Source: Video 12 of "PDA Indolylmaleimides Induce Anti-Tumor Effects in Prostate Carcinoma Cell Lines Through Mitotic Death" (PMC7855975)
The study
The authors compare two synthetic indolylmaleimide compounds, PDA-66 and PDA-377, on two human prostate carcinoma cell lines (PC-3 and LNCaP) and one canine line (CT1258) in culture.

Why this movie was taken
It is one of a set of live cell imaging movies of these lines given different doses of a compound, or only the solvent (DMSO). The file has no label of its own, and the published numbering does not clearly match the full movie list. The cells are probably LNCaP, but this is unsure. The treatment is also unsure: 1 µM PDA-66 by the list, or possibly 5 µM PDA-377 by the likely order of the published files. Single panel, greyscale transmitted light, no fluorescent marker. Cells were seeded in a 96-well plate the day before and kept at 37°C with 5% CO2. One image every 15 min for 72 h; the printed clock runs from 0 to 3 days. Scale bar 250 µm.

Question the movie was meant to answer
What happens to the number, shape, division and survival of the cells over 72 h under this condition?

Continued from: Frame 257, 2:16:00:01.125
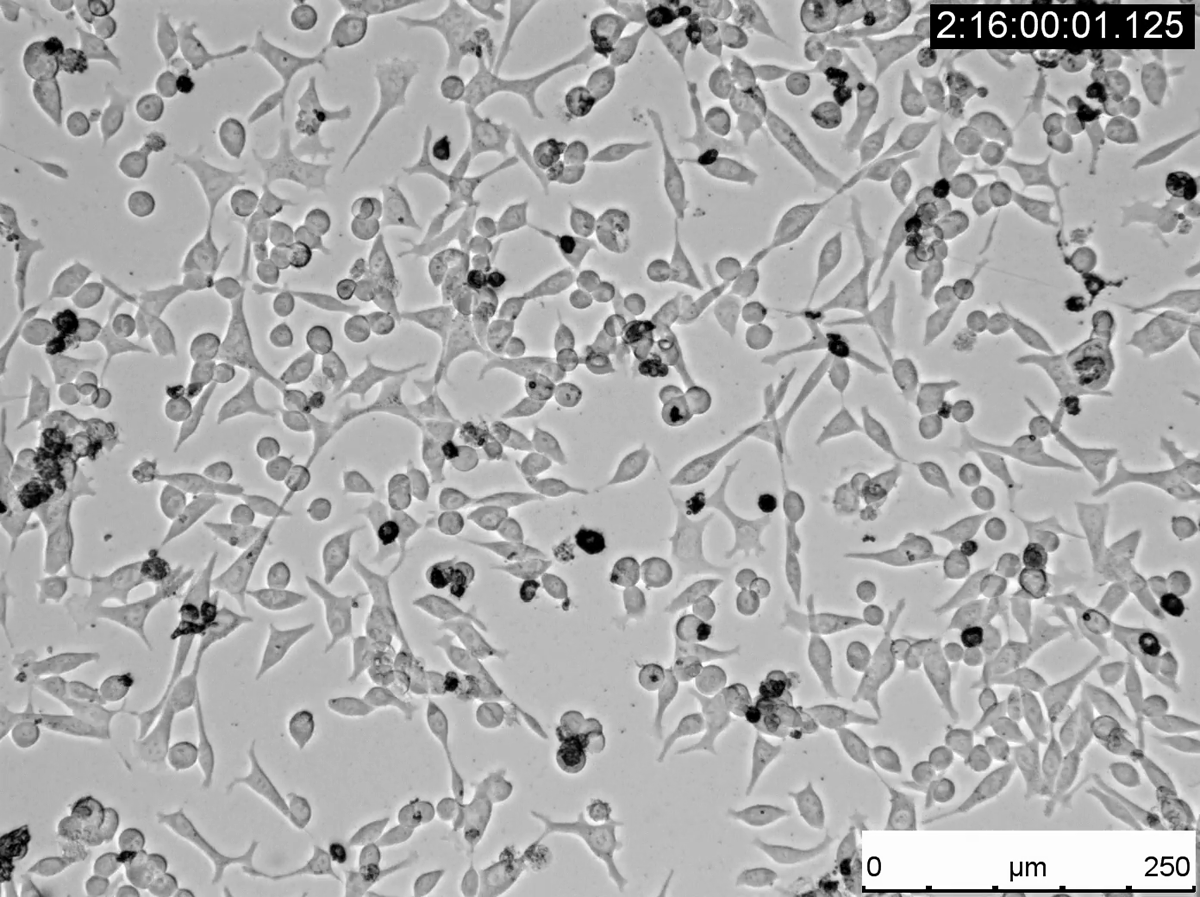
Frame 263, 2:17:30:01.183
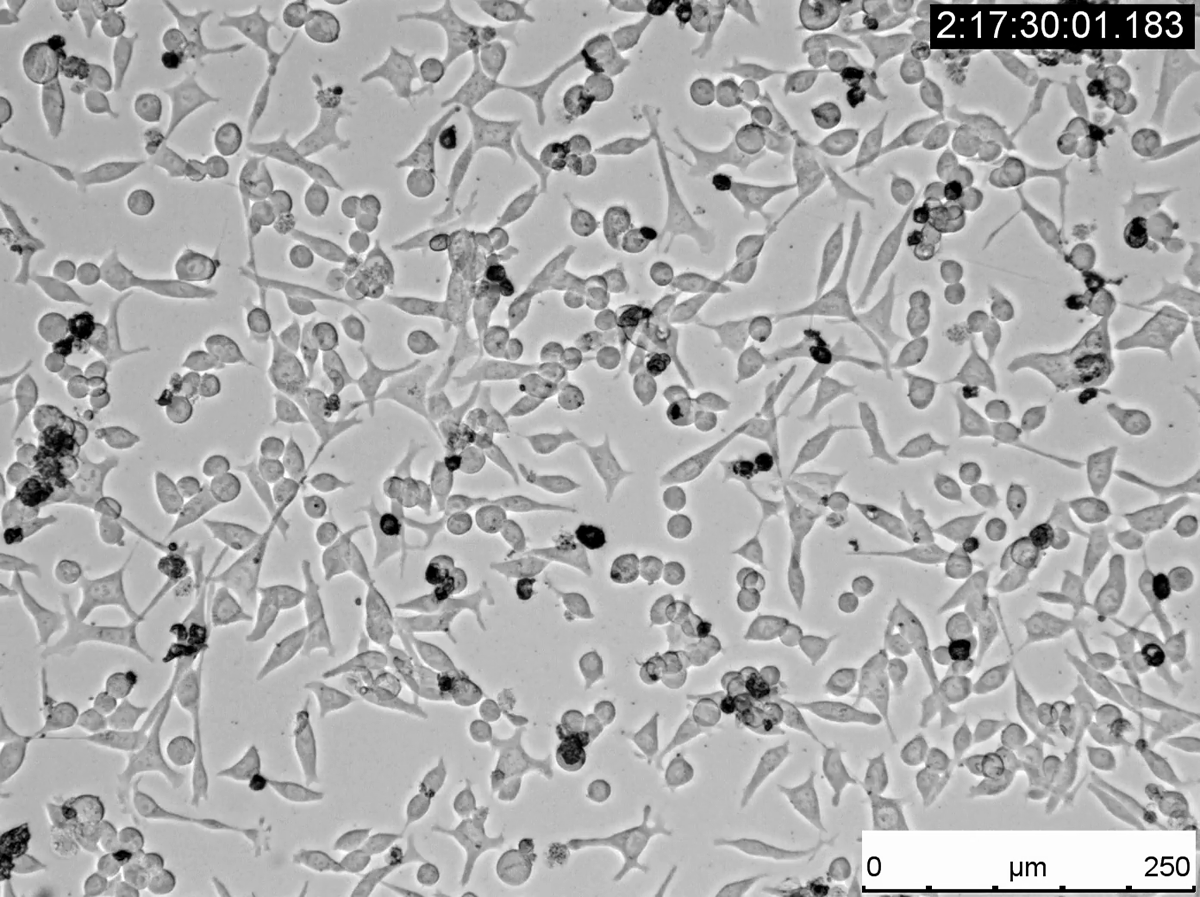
The cells are dividing in quick succession while others recover their grip. Near the centre, the star-shaped cell that had broadened into a pale sheet rounds between 64.25 and 64.5 h and is two bodies by 65.25 h. Beside it, a round neighbour splits into two smaller spheres at 64.75 h, and below and right of centre a spindle rounds by 64.25 h and is a pair by 65.25 h. Each of the two spread cells goes from rounding to two cells in about an hour, so spindle assembly and cleavage work at ordinary speed in these cells.

The vacuolated clump right of centre rounds into smooth lobes by 64.25 h, and from 64.75 h a vacuolated spindle draws out of it. Beside that spindle, pale material flattens by 65.25 h into a thin, star-like sheet. At least one cell therefore kept a working cytoskeleton, although the granular remnant may still include a lost neighbour.

The large cell at right spreads into a broad wedge while keeping its dark contents, which favours tolerated engulfment over terminal injury. Below it, another cell trails a roughly 100 µm process, probably stabilised by microtubules. Below centre, the three-lobed group remains clustered and round. No wave of death appears.

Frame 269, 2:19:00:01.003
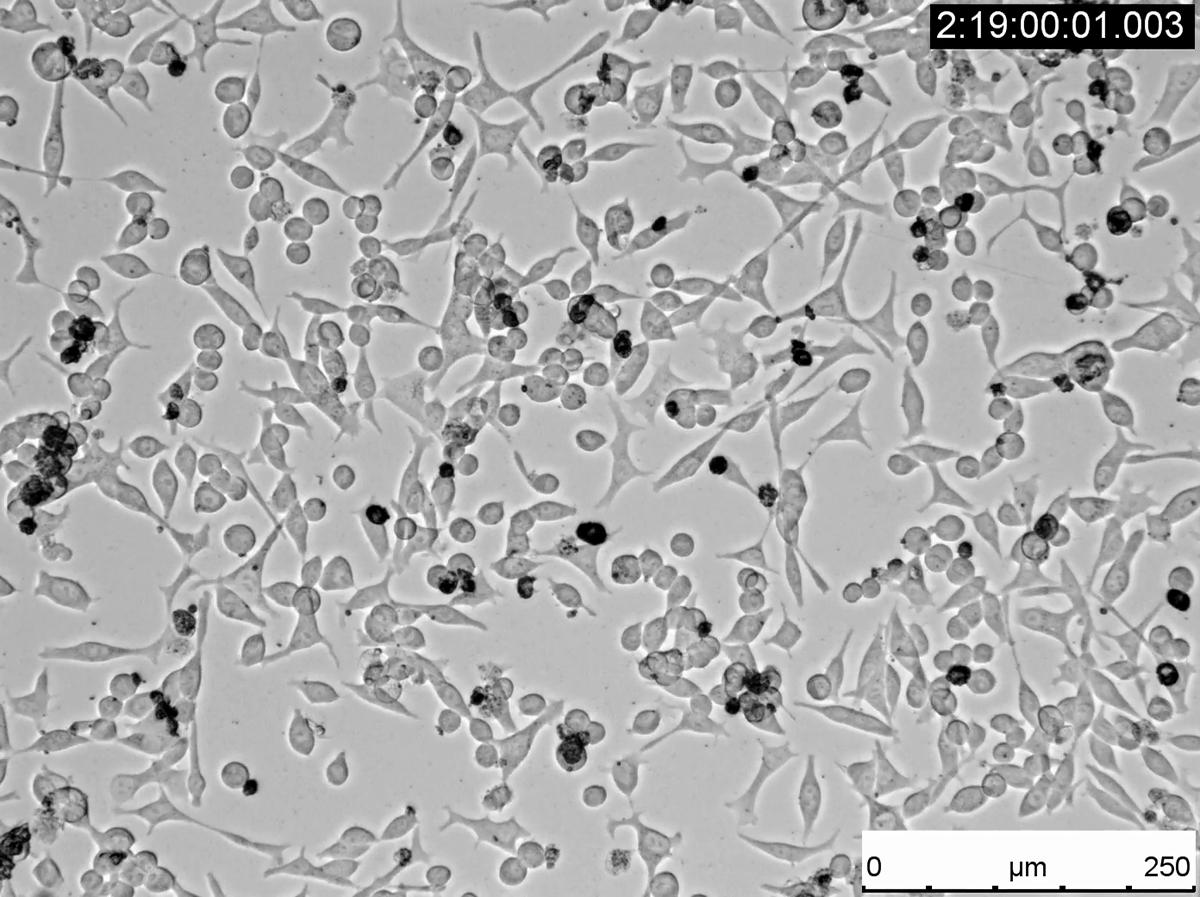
Individual cells are gaining and losing their grip within minutes, even side by side. Left of centre, a stack of rounded lobes beside a dark corpse spreads after 65.75 h and separates into spindles and smaller cells, so stacking there was reversible. Nearby, a star-shaped cell thins into a pale sheet, while a broad spindle becomes a large smooth sphere within 15 min by 67 h. That speed and its clean outline suit mitotic rounding, but it has not divided yet.

At lower left, a tapered cell carrying a corpse lets go of its neighbour and rounds with the corpse still attached. The large cell at right keeps a broad arm while rounding more closely about its dark contents, so it still grips the substrate with what is probably engulfed dead material.

Near the centre, two touching corpses end about 45 µm apart, probably dragged by attached cells. I could trace no completed division, and no wave of death appears.

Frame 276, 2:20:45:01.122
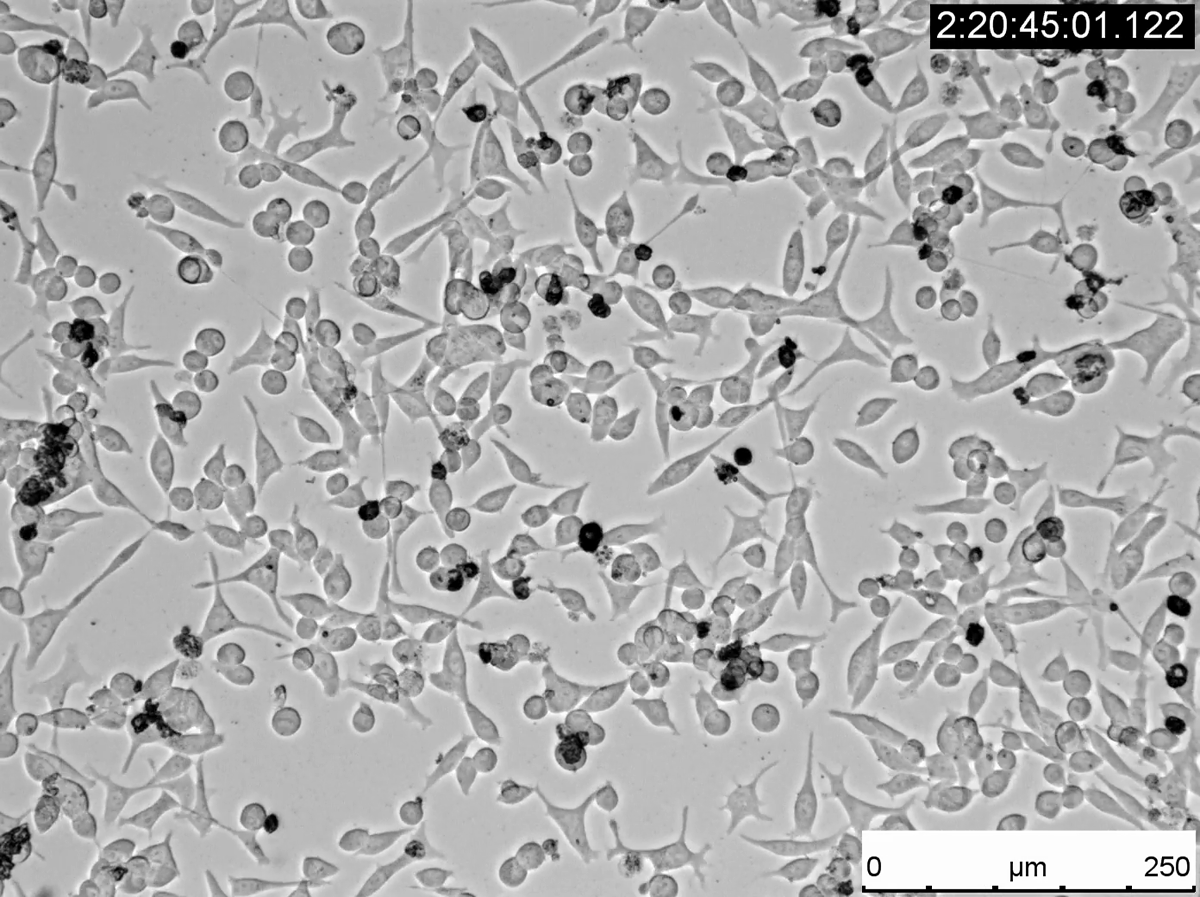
The cells keep trading grip for contraction, and a prompt division completes among them. Left of centre, the broad spindle that rounded at 67 h pinches in the middle at 67.5 h and is two cells by 67.75 h, one already tapered. Rounding to cleavage takes well under an hour, so chromosome alignment and cytokinesis were not delayed here.

The two corpses that had been pulled about 45 µm apart are side by side again within 15 min. They then pivot around each other, so a strand or an attached cell probably still tethers them and pulls back under myosin tension.

Several isolated cells change grip: two tapered cells at lower left draw in to spheres, one shedding its debris, while a sphere below centre sends out short points by 68 h. Farther left, another cell draws out a process of roughly 100 µm, so long-range elongation persists late in the movie.

Within the central cluster, a triangular sheet becomes a broad, speckled oval about 60 µm wide by 68.5 h. An enlarged cell after failed division is possible, as are overlapping cells. Right of centre, an oval cell gains a round partner at 68.75 h, as a small neighbour crawls in and rounds against it. No wave of death appears.

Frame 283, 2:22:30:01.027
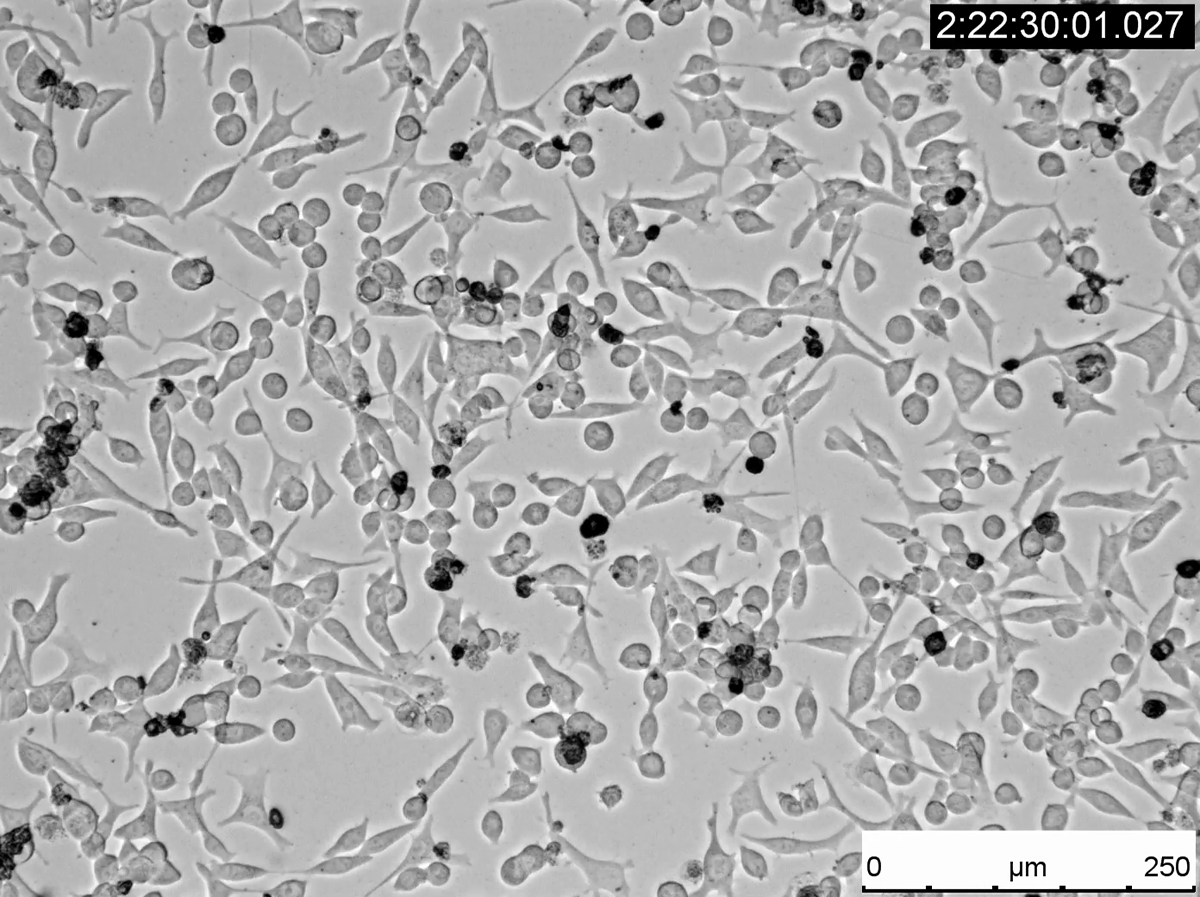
The cells' long connections are proving temporary, while division continues beside them. At lower left, the sphere that shed its debris becomes two smaller spheres by 69.25 h, roughly 1.5 h after rounding. In the central region, a round cell bearing a dark body swells and splits between 69.75 and 70 h, leaving the body on the surface between its two halves. The corpse was therefore probably stuck outside it, and did not stop cleavage.

At left, the roughly 100 µm process is lost between 70 and 70.5 h and its cell shortens, probably after its attachment gave way under myosin tension. The two pivoting corpses separate again to about 45 µm, one now held beside a round cell, so any tether between them was yielding or transient.

The broad speckled oval in the central cluster flattens into a wide, angular sheet by 70.5 h. Its continuous outline favours one large cell over overlapping cells, though failed division remains a guess. A tapered cell at the cluster's edge rounds by 69.75 h into a large isolated sphere, undivided so far. Below, smooth material beside a corpse turns to granular debris, suggesting lysis, while death elsewhere remains scattered.

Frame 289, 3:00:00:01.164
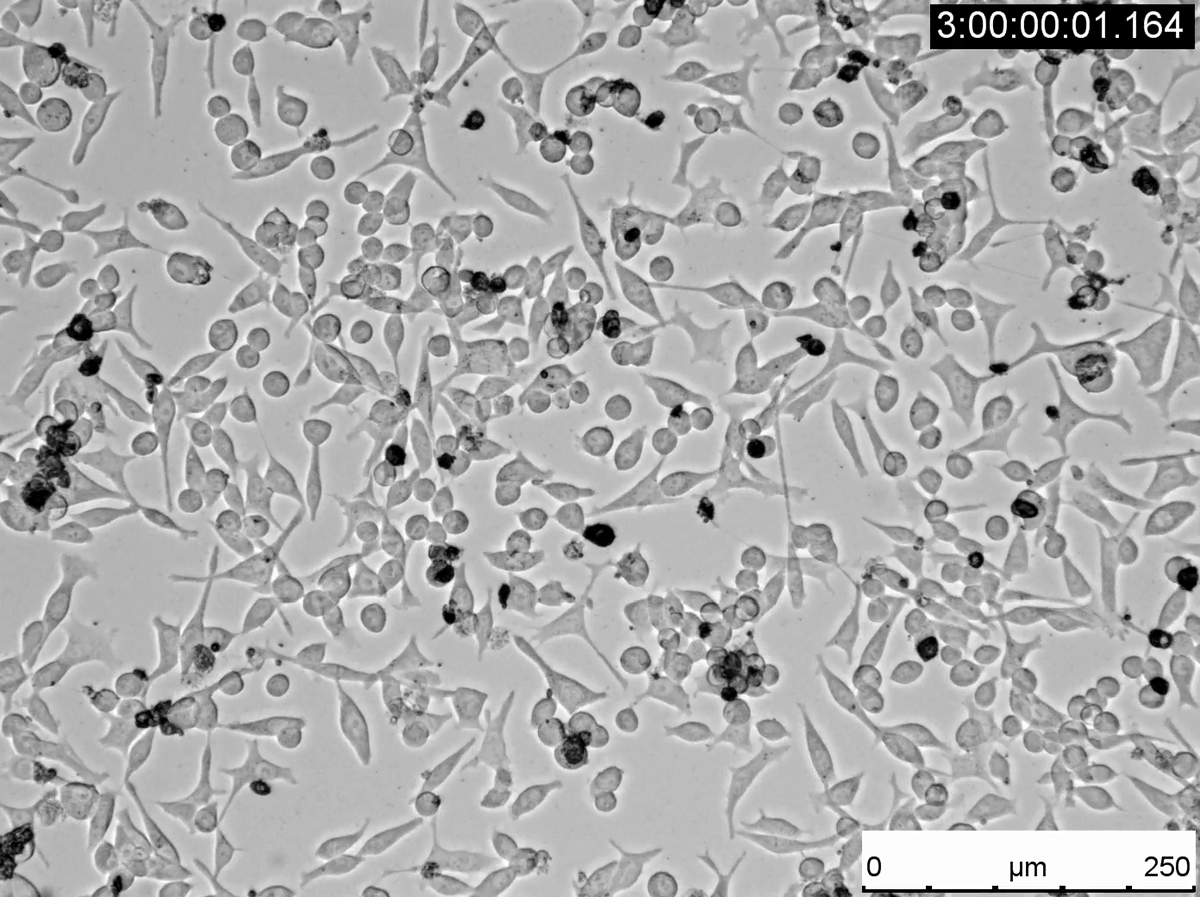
The cells end the movie still exchanging grip for contraction, with no final arrest or collapse. At upper left, a branched cell loses its long arm and draws into a teardrop by 72 h, while the spindle it had met shortens to an oval, probably after their contact let go under tension. Near the centre, a tapered cell leaves a dark corpse and moves about 40 µm, staying compact, while a neighbour broadens into a pale star, so motility and actin-driven spreading persist.

The large isolated sphere remains undivided about 2.25 h after rounding, either slow in mitosis or simply detached. The broad angular cell persists as a sheet, and the large cell at right keeps its dark contents and an arm, weakly favouring tolerated engulfment.

Over 72 h the cell-covered area has grown about 2.6-fold despite scattered death. Most spread cells that could be followed went from rounding to cleavage in about half an hour to two hours, so mitosis is not generally arrested. The weak grip, long-lived spheres and occasional joined or failed daughters could reflect microtubule or kinase disturbance, or simply this weakly attaching line; without a matched control or certain treatment neither can be blamed.

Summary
These cells balance integrin–actin grip against myosin contraction, and use the same rounding machinery to divide. They began sparse and mixed, then became compact spindles and spheres within about three hours. From roughly 13 h many re-spread, and by 27 h the main cluster had loosened into spindles and chains. Divisions ran from the first half-day to at least 70 h. Most spread cells that could be followed went from rounding to cleavage in about half an hour to two and a quarter hours (9.5–11.75, 27–28.5, 53.25–55.25, 59.5–60.75, 64.25–65.25 and 67–67.5 h). Other cells were detached and round for many hours first, and several apparent divisions were only neighbours crawling up and docking. Dark corpses built up mainly in the first 30 h, then increased slowly. From about 50 h cells drew out processes over 100 µm long, broke contacts, recoiled and dragged corpses while still dividing. By 72 h the field held spindles, stars, sheets and many spheres, and was much more crowded.

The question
Partly. Cells became more numerous: the area they cover rose about 2.6-fold, steadily and without a plateau, though migration and spreading may contribute. Shape stayed mixed and reversible, with many spheres at 72 h beside well-spread cells. Division continued throughout and was mostly prompt once a cell rounded, so there was no general mitotic arrest of the kind reported for PDA-66 in neural progenitors (PMC3922486). One furrow faded and one pair of daughters stayed joined for hours, so cytokinesis sometimes faltered. Death was scattered (dark corpses, one ballooning cell, fragmenting spheres) and never became a wave. A neighbouring movie of the set (Video 13), apparently the same line, gained only about 1.4-fold in covered area and filled with debris, so the condition here is the milder of the two; that movie's treatment is also unconfirmed. No matched DMSO control of this line was identified, so the movie cannot show how much the compound slowed growth or weakened grip.

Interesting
1. Roundness has two meanings here. Some spheres divide within about two hours of rounding; others persist for over 15 h and then spread, or divide late. Weak attachment, typical of LNCaP (PMC4223027), probably explains the long-lived ones. I am fairly sure of the two classes, less of the cause. Histone-H2B and tubulin reporters, with a DMSO control, would time mitosis itself.

2. Some daughters fail to part. A pair formed by 27.5 h merged into one oval by 30.5 h and became a single spindle. Another pinched at 10 h, spread as one sheet and separated only at 17.25 h. This could be incomplete abscission or a mild microtubule effect; overlap is the alternative. Membrane and nuclear labels would count nuclei and show whether broad cells, such as the one at 68.5–72 h, are polyploid.

3. Living cells carry, tug and perhaps swallow corpses, and can divide while carrying one (45.75–47.25 and 70 h). One cell at right kept dark contents from about 57.5 to 72 h. Carrying is certain; engulfment is only likely. Confocal sections with a pH-sensitive corpse dye would distinguish uptake from overlap.

